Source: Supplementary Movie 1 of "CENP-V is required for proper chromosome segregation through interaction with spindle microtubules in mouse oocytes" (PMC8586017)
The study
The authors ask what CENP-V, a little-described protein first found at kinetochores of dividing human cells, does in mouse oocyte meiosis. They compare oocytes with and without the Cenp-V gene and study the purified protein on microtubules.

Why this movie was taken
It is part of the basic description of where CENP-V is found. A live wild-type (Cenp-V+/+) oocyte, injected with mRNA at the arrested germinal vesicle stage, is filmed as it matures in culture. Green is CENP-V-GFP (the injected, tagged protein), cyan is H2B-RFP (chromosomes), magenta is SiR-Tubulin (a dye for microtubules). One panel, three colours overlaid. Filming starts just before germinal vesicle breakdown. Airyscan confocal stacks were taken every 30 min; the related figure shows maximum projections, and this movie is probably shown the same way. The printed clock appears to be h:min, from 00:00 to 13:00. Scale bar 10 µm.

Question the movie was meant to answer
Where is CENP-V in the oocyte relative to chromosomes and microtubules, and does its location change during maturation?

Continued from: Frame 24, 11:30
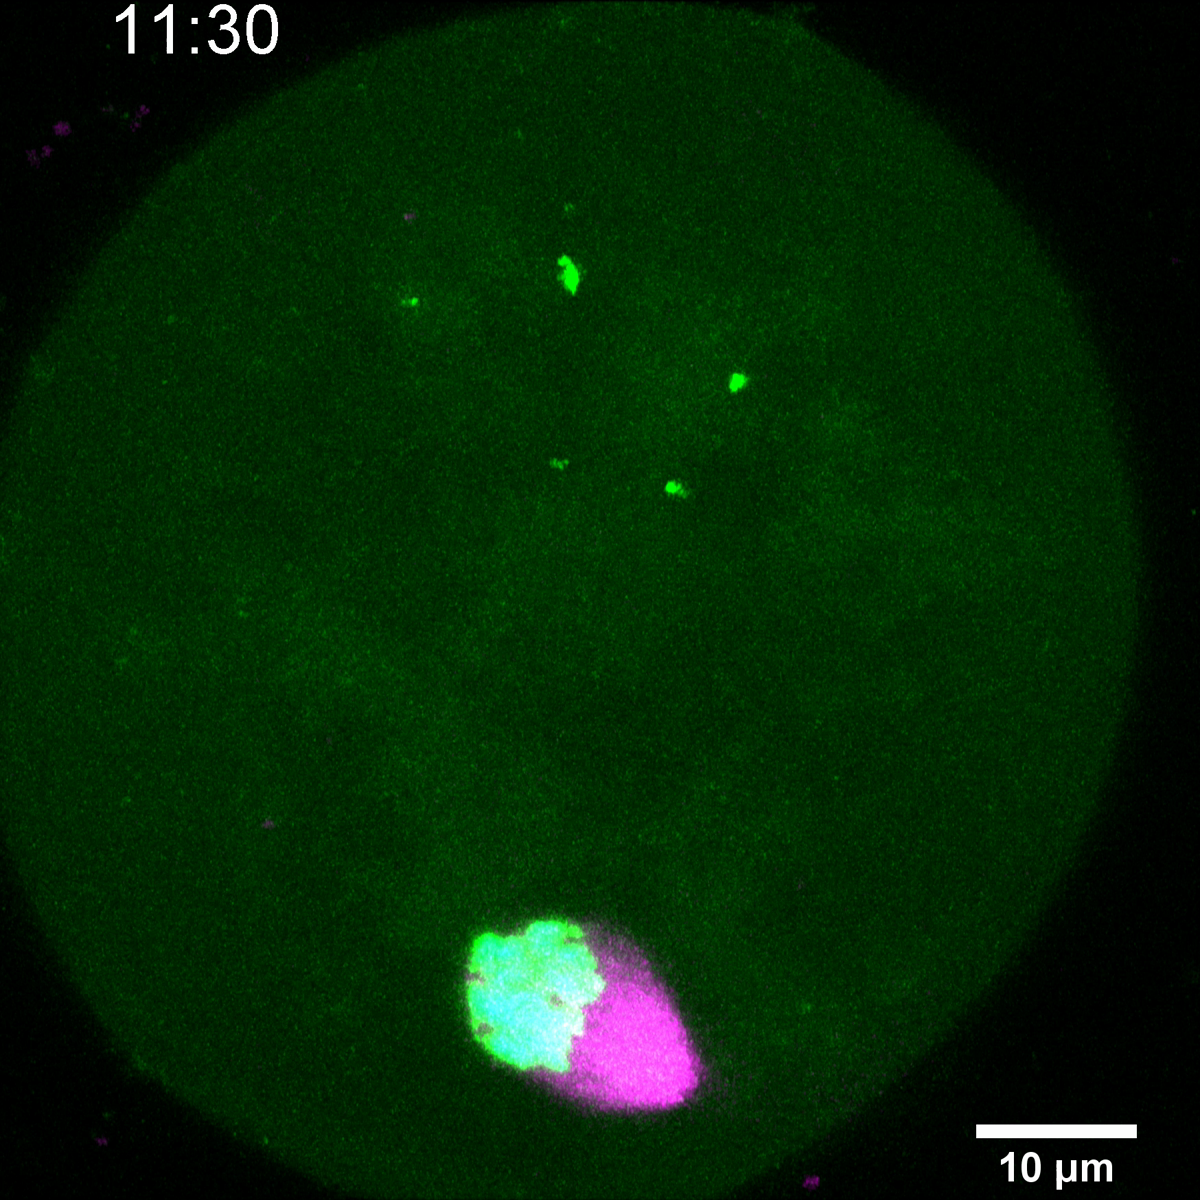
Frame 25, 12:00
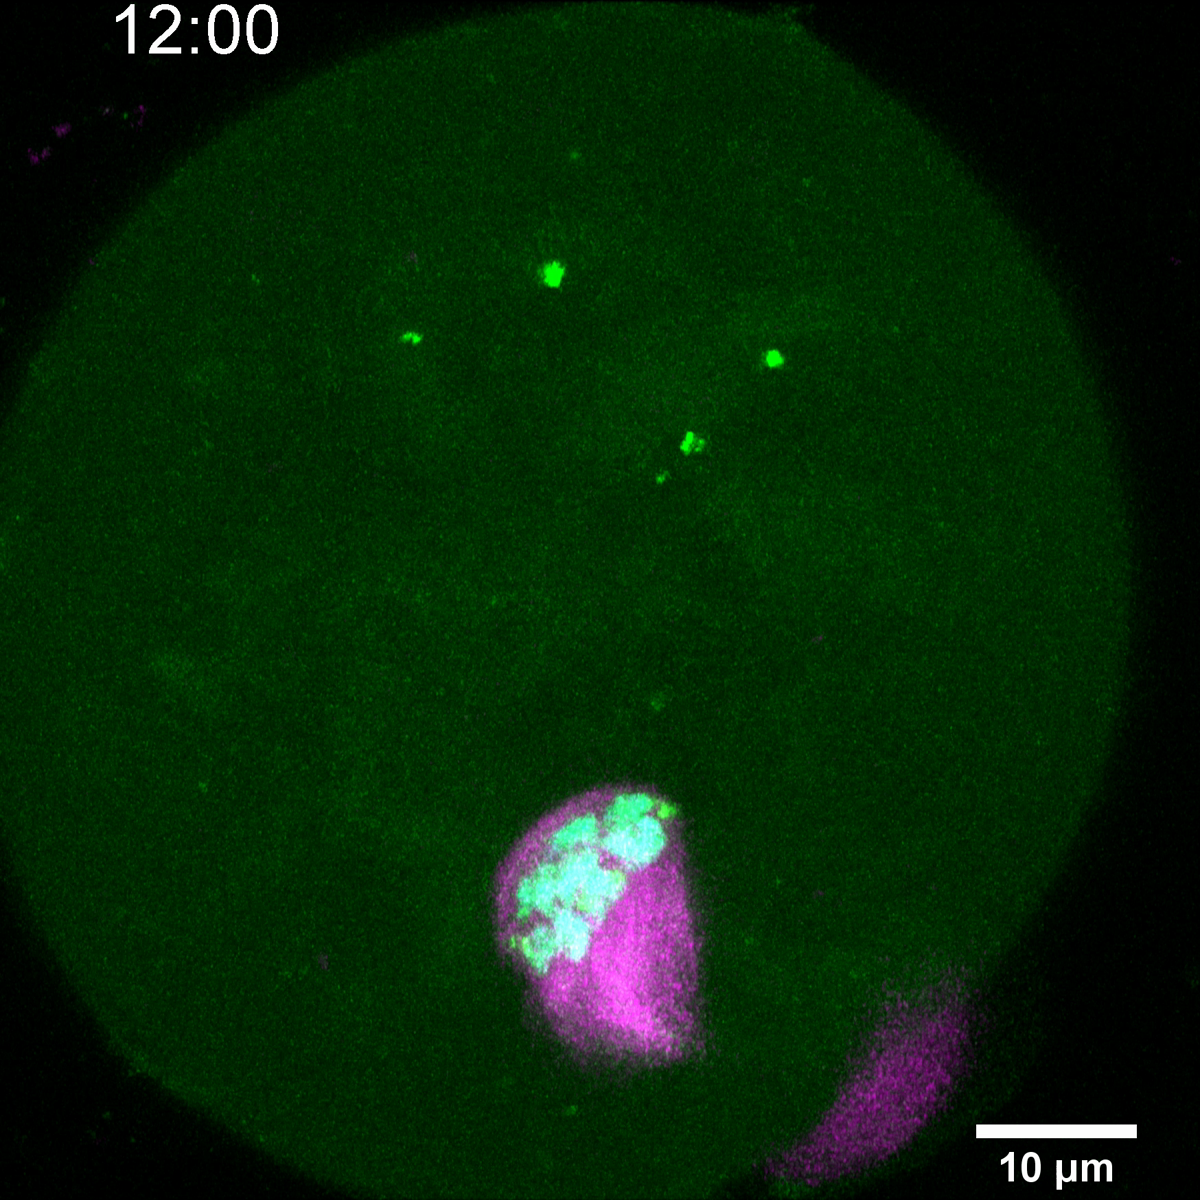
The oocyte has probably left telophase I and begun rebuilding microtubules around its retained chromosomes, the first step toward a meiosis II spindle. SiR-Tubulin now forms a thin hood on the inner side of the chromosomes, nearly bare at 11:30, as well as the larger wedge facing the cortex. Mouse oocytes normally skip chromatin decondensation here because Cdk1 activity soon recovers. The compact mass has loosened into lumps in a band about 14 µm long, though tilt could also open it out and expose the hood.

A second, fainter tubulin body has appeared at the cortex, across a gap of about 8–10 µm. It sits in a dim, rounded compartment that bulges beyond the oocyte's outline and holds only about half the oocyte's CENP-V-GFP signal. That makes it probably the polar body with its share of the spindle, partly out of the stack; no H2B shows in it and no membrane is marked, so complete separation is not proven. The retained set moved about 8 µm inward, more than most free foci, so rolling alone may not explain it.

CENP-V-GFP still covers whole chromosomes, with small H2B-poor specks at the band's ends. The tubulin around the retained set carries CENP-V-GFP at about 1.7 times cytoplasm, while the outer body shows no enrichment over its own dim surroundings.

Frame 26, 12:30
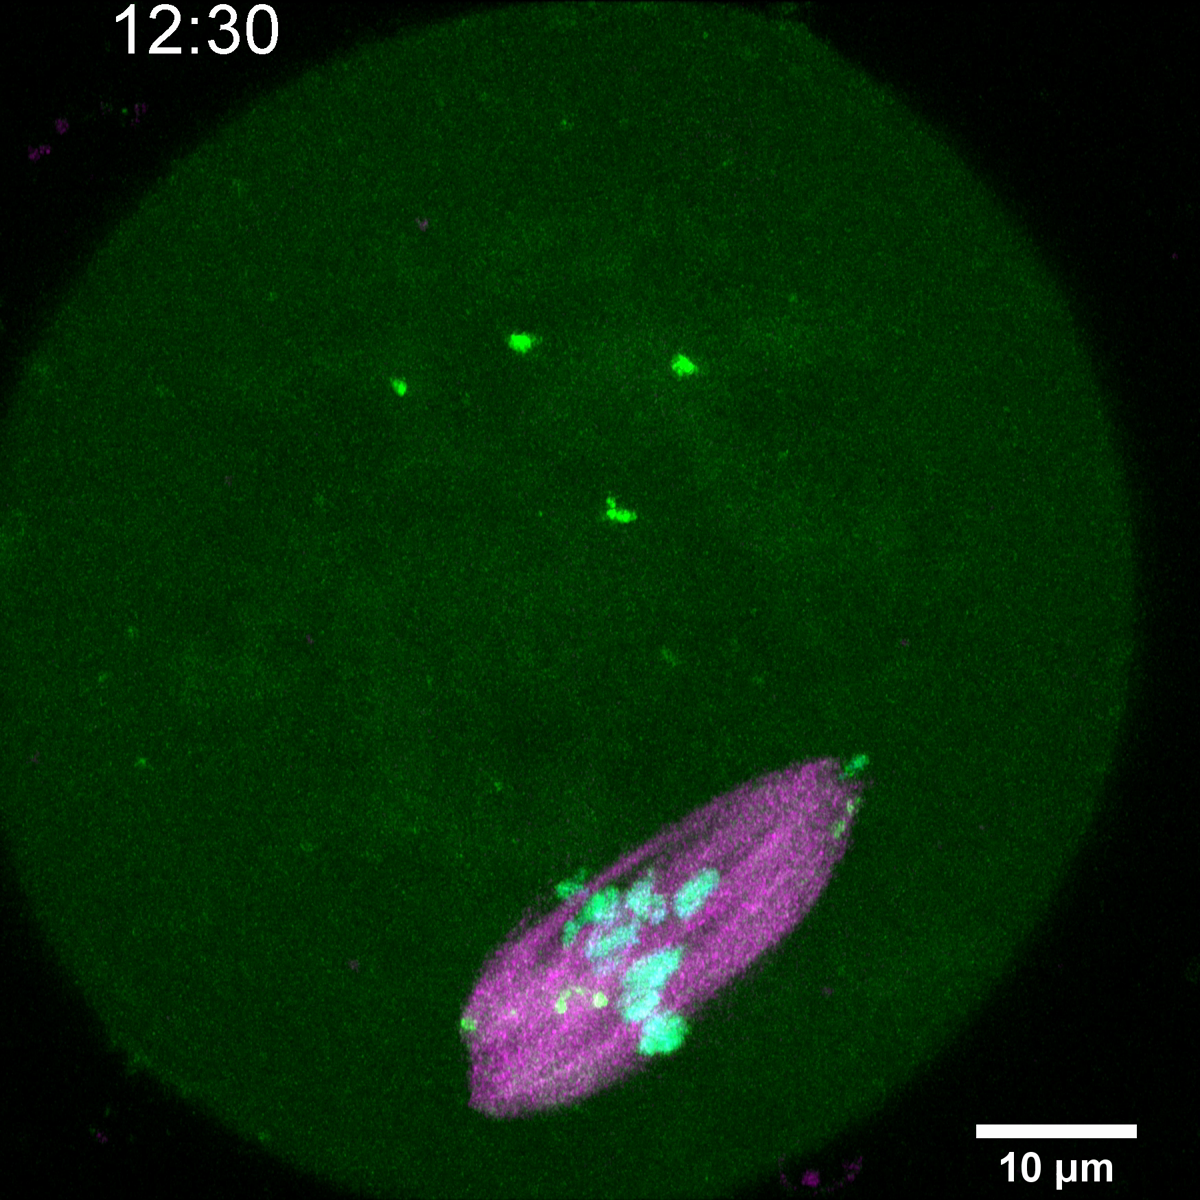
The oocyte has built a bipolar meiosis II spindle around its retained chromosomes. The hood and wedge of SiR-Tubulin flanking them at 12:00 were probably the two half-spindles forming, which have now extended into one striated, barrel-shaped array about 32 by 12 µm, although a change of tilt may account for some of the length. Its lower tubulin brightness fits microtubules spread over a longer array. Roughly eight to ten separate chromosome bodies straddle its middle. That is prometaphase II: one body lies toward a pole, others at the edges. Some of the 20 expected chromosomes probably overlap.

The outer tubulin body has left view; the free foci shifted together by about 3–6 µm, so the oocyte probably rolled and may have carried the presumed polar body out of the stack.

CENP-V-GFP still covers whole chromosomes. H2B-poor specks now mark both ends, with a beaded arc in one half-spindle, perhaps MTOCs being sorted to the poles. Diffuse CENP-V-GFP lies in both half-spindles at about 1.7 times cytoplasm, stronger in the half with more tubulin, and weakly follows the fibres, so some is probably microtubule-bound.

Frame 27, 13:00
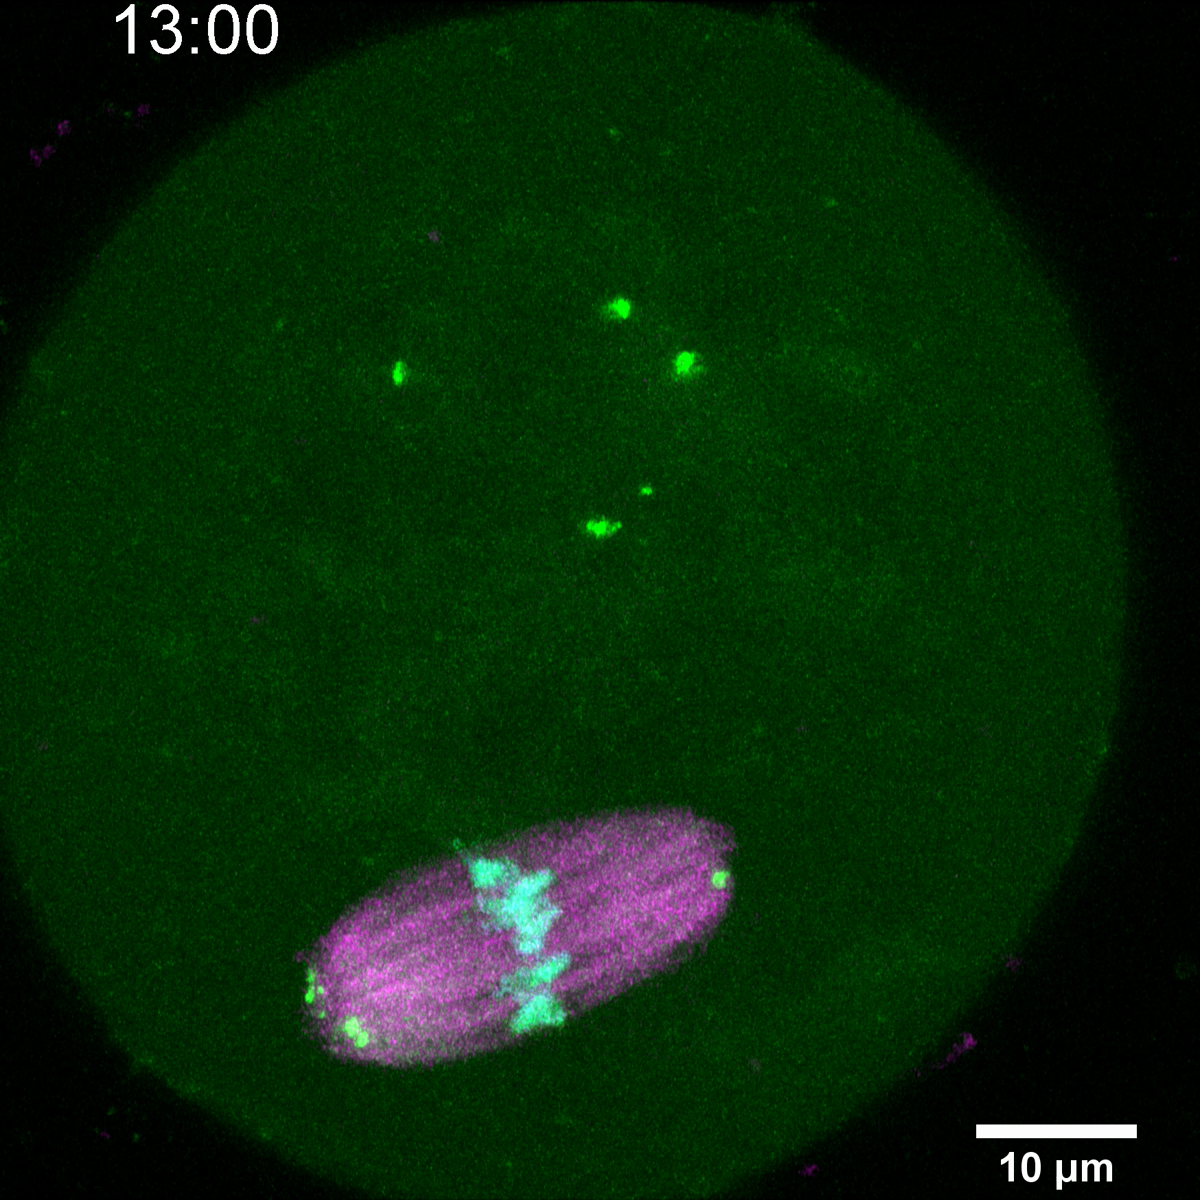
The oocyte has aligned its chromosomes and reached metaphase II, or very nearly. In half an hour, chromosomes spread across the middle third of the spindle have closed into a ragged plate about 12 µm long and 4–6 µm thick, and none now stands off toward a pole. Motors and balanced pulls on sister kinetochores probably did this. Mouse eggs then normally hold here, with Emi2 restraining APC/C until fertilisation; the arrest itself is not tested.

The spindle turned about 20° and slid about 8 µm, ending roughly parallel to the nearby cortex, as mature mouse spindles usually lie. Three of the larger free foci moved at most about 1.5 µm, so simple rolling cannot explain it. The polar body is not in view.

CENP-V-GFP still coats whole chromosomes without kinetochore dots. The beaded arc has gone, while specks gather at both poles, supporting MTOC-like sorting, though tilt could contribute. Diffuse CENP-V-GFP along both half-spindles is about 1.9 times cytoplasm and again weakly follows the fibres. Its excess is roughly half that over the chromosomes, so the microtubule-associated pool is substantial, though it stays below the 2.6-fold peak of metaphase I.

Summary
The oocyte took its chromosomes from prophase arrest through meiosis I and, probably, to metaphase II. At 00:00 CENP-V-GFP coated chromatin in the germinal vesicle, including the presumed shell around the nucleolus. As the nucleus broke down around 00:30–01:00 and chromosomes condensed, most of that protein left the chromatin. Without centrioles, a microtubule ball formed by 02:00 and elongated by 04:00. In mouse oocytes MTOCs, motors and TPX2 do this work, and a RanGTP gradient is dispensable for the first spindle (PMC2556383). Bivalents first gathered into a belt at about 05:00–06:00, loosened repeatedly, and formed a ragged metaphase I plate at 10:00. Meanwhile the spindle moved cortically, probably by actin-based forces, with oocyte rotation contributing to apparent movement.

Chromosomes capped one spindle end at 11:00 beside a notch and a dim bulging lobe, and formed a compact mass at 11:30, indicating anaphase then probable telophase I. At 12:00 a tubulin body lay in a dim compartment outside the oocyte's outline, probably the polar body. Partner chromosomes were never seen, so separation is inferred mainly from the retained half. Microtubules returned around this set at 12:00, formed a bipolar spindle by 12:30, and carried a plate at 13:00. Sustained arrest was not tested.

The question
Largely answered for the tagged protein: its location changes. CENP-V-GFP is overwhelmingly on chromatin at 00:00, then drops there at least fourfold by 00:30 while H2B roughly doubles. The remainder stays on whole chromosomes, without kinetochore dots or clear further loss. A diffuse pool fills the ball from its start, at about 1.8 times cytoplasm, climbs to about 2.6 times at metaphase I, and falls to 1.7–1.9 times from 11:30. Early on it does not follow individual microtubules and may be partly soluble; from about 09:30 it weakly follows fibres at metaphase I and again in the second spindle. Purified CENP-V sits on microtubules in the authors' single-particle movie, so direct binding is plausible. Foci appear at spindle edges at 04:00 and clearly mark poles at 10:00 and 13:00; others stay in the cytoplasm.

Cytoplasmic CENP-V-GFP rose about 2.7-fold during the film, probably by continued translation, so rising amounts partly reflect expression. Clipping hides detail at 00:00 and 11:00–11:30. Separate unclipped channels and endogenous protein staining are needed.

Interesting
Chromatin lost most of its CENP-V-GFP within the half hour when chromosomes condensed. Cdk1-dependent release or degradation could explain it. High confidence in the drop, low in the cause. Filming every minute with a Cdk1 inhibitor or proteasome block would separate these.

Free CENP-V-GFP foci, mostly away from the spindle, increased from one conspicuous focus at 04:00 to four at 10:00 and five at 13:00, without visible tubulin asters. They could be cytoplasmic MTOCs or overexpression aggregates, which the rising cytoplasmic level makes a real possibility. Moderate confidence in the foci, low in their identity. Staining untagged oocytes for CENP-V, pericentrin and gamma-tubulin, with dose titration, would separate these.

Metaphase I alignment took about nine hours after microtubules appeared; the second spindle aligned within about 1.5 hours of the 11:30 mass. Mouse oocytes accumulate TPX2 (PMC2556383) and other factors such as Prc1 that let the second spindle become bipolar without kinetochores (PMC7253481); simpler chromosome attachments could also help. High confidence in the contrast, one cell only. Time more oocytes, with these factors perturbed.

